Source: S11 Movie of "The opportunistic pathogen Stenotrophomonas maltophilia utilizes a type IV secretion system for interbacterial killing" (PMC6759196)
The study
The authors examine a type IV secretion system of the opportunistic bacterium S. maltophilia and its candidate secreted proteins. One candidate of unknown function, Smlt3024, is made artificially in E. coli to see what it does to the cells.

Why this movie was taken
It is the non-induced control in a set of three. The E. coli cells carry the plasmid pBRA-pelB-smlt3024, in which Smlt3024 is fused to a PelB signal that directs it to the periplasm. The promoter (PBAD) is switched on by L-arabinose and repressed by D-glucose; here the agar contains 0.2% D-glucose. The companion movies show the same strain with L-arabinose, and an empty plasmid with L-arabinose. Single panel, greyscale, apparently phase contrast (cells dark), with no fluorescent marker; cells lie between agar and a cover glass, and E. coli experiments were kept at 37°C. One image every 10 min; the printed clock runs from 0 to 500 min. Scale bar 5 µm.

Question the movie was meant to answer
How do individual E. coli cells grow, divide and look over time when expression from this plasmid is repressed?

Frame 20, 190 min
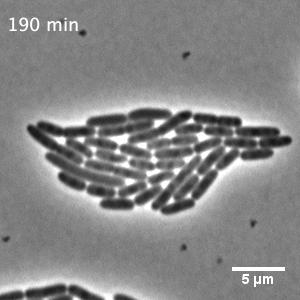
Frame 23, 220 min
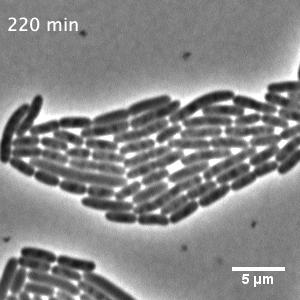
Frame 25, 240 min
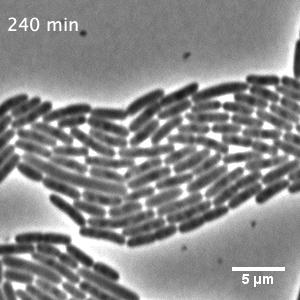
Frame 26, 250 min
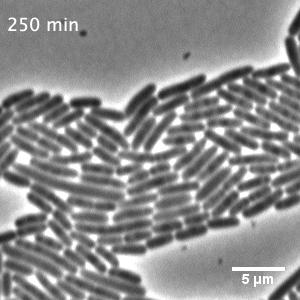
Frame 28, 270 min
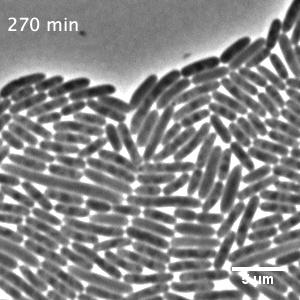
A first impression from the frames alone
A stalled lineage may set where the whole sheet first buckles. Seen: the two non-elongating edge cells sit above a seam where rods on either side meet at an angle (190-250 min). The margin folds into a notch at their junction (240-270 min), rods fan toward a point just behind it, and the first strong dark out-of-plane spot appears near that point at 280 min. Known: orientation defects and compression favour verticalization in growing bacterial sheets. Inference: one physiologically slow pair acted as a passive hinge, its faster neighbours folded round it, and the resulting defect became a site of escape into the second layer. This would link single-cell growth heterogeneity to colony architecture. The notes describe the notch and the stacking separately. This is one example, and smaller overlaps appear elsewhere at the same time.

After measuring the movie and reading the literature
Two stalled cells, a fold, then cell stacking
Once, in one colony, two sister E. coli at the edge stopped growing, the edge folded where they meet, and the first cells stacked about 7 µm behind the fold; later stacking there and stacking in a second movie do not follow this pattern, so a causal link is untested.

What is missing comes first. Whether the stalled cells caused the fold cannot be tested here: that needs single cells stopped on purpose, or simulation. Two tests that could be run came out against the wider claim. In the empty-plasmid movie S10, first overlaps did not lie near slow edge cells (0 of 1). Across 11 dark-spot sites in two movies, only 1 had a +1/2 orientation defect within 1 µm in the frame before at both smoothing scales.

The events themselves are real, once, in one colony. Two cells on the upper edge are sisters from a cell dividing at about 140-150 min. Neither elongates again: one goes from 3.8 to 2.9 µm by 280 min, the other from 3.9 to 3.3 µm by 270 min, while the one growing edge neighbour measured goes from 3.1 to 5.1 µm in 30 min. The stall began earlier than the reader reported. The pair kinks at its junction by 34° at 240 and 77° at 260 min (angles). Beneath it the rods are within 15° until 220 min, then diverge to 61° at 240 and 111° at 260 min. A comet-shaped defect lies behind the notch from 250 min and by 270 min is about 1 µm from where the first dark overlapping cell appears at 280 min. That overlap is about 7.5 µm from the notch and leads other sites by 10-20 min.

The fold opens while neighbouring colonies press in from the right, left and lower left. Grant et al. found that E. coli often invades the agarose where colonies collide, and E. coli sheets make such defects without special cells. Defects promote layers in motile Myxococcus, but the 11-site count does not show that here.

In S10 one edge cell is flat for 100 min and its neighbour lengthens slowly. The edge bends late, and the first overlaps at 290-300 min are about 17-19 µm away. So slow edge cells are not enough to place the first overlap, the toxin plasmid is not needed for stalls, and stacking starts at a similar time in both.

The source paper says these cells grew normally; Fig 4G prints the notch and overlaps without comment. Best reading: a compressed sheet folded at one point and gave way there slightly before elsewhere. The sequence is seen; the hinge is an untested idea resting on one example.

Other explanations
1. Collision compression, with the fold site set by packing (about 45% as main cause). The colony meets neighbours on the right at 200-210, left at 220-230 and lower left at 240-250 min, as the notch opens. Grant et al. saw invasion often start where colonies collide. For: timing. Against as sole cause of place: the notch is at the sisters' junction and the overlap is about 7 µm from visible contacts. No force or flow map was made.

2. Chance in ordinary orientation dynamics (about 40%, compatible with 1). E. coli sheets make +1/2 defects without special cells; S10 has 4-7 per frame at 250-290 min (8 px). One close match among 11 sites is what chance could give. Against: this defect arises directly behind the junction and persists for three frames.

3. Another stalled cell: a long featureless rod ends on the deeper seam. Not measured; not excluded.

4. Slow growth as result of the fold: rejected, the stall precedes it by at least 60 min.

5. Leaky toxin as cause of the stall: not needed, as an empty-plasmid colony also has a stalled edge cell; not excluded for this pair.

6. Focus or linking artefact: unlikely; the spot becomes whole dark rods by 290 min, no duplicate frames were flagged. There is no z-stack, so 'out of plane' is inferred from darkness.

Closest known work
Nearest: PMC4208374 (Grant 2014, passages opened). Same: E. coli monolayer to second layer under agarose, invasion near the colony centre or often at collision points, explained by compression and friction. Different: passages read do not give stalled cells or orientation defects a role.

PMC6180060 (Dell'Arciprete 2018, passages opened): E. coli monolayers make ±1/2 defects; growth near uniform in space; no stalled-cell hinge in the passages read.

PMC11754464 (Han 2025, opened): in Myxococcus +1/2 defects gather cells and promote layers; driven by motility, cells not growing. The 11-site count here does not reproduce that link for E. coli.

PMC8599862 (opened): Vibrio reorientation; cites Copenhagen 2021 on defects and layers.

PMC5863959 (opened): simulation after Asally 2012, local cell death places wrinkles in B. subtilis biofilms; same idea of inactive cells placing a buckle, but in thick matrix-bound biofilm.

PMC6533293 (search abstract only): stress-driven buckling and edge instability in chaining B. subtilis.

Left as new: one example of an edge fold at the junction of two non-growing sisters; its mechanical role is untested.

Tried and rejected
Defect-to-overlap as a general link: tested on 11 dark-spot sites and not supported; my first draft leaned on the single 280 min event. Automatic segmentation cut interior rods, so there is no growth map of the sheet and only 1 growing control cell. Automatic notch depth latched onto interior pixels and was discarded. The coarse first defect finder missed the fan before 280 min; replaced by a pixel winding count with a synthetic control, whose results depend on smoothing. The 280 min defect distance is contaminated by the spot itself and is not used. Grey level at the sisters' junction varied between 69 and 110 with no clear trend, so lasting attachment is neither shown nor excluded. S10 lengths are hand-placed ends only. Some dark-spot sites in a check may be dark in-plane rods. No simulation was run.

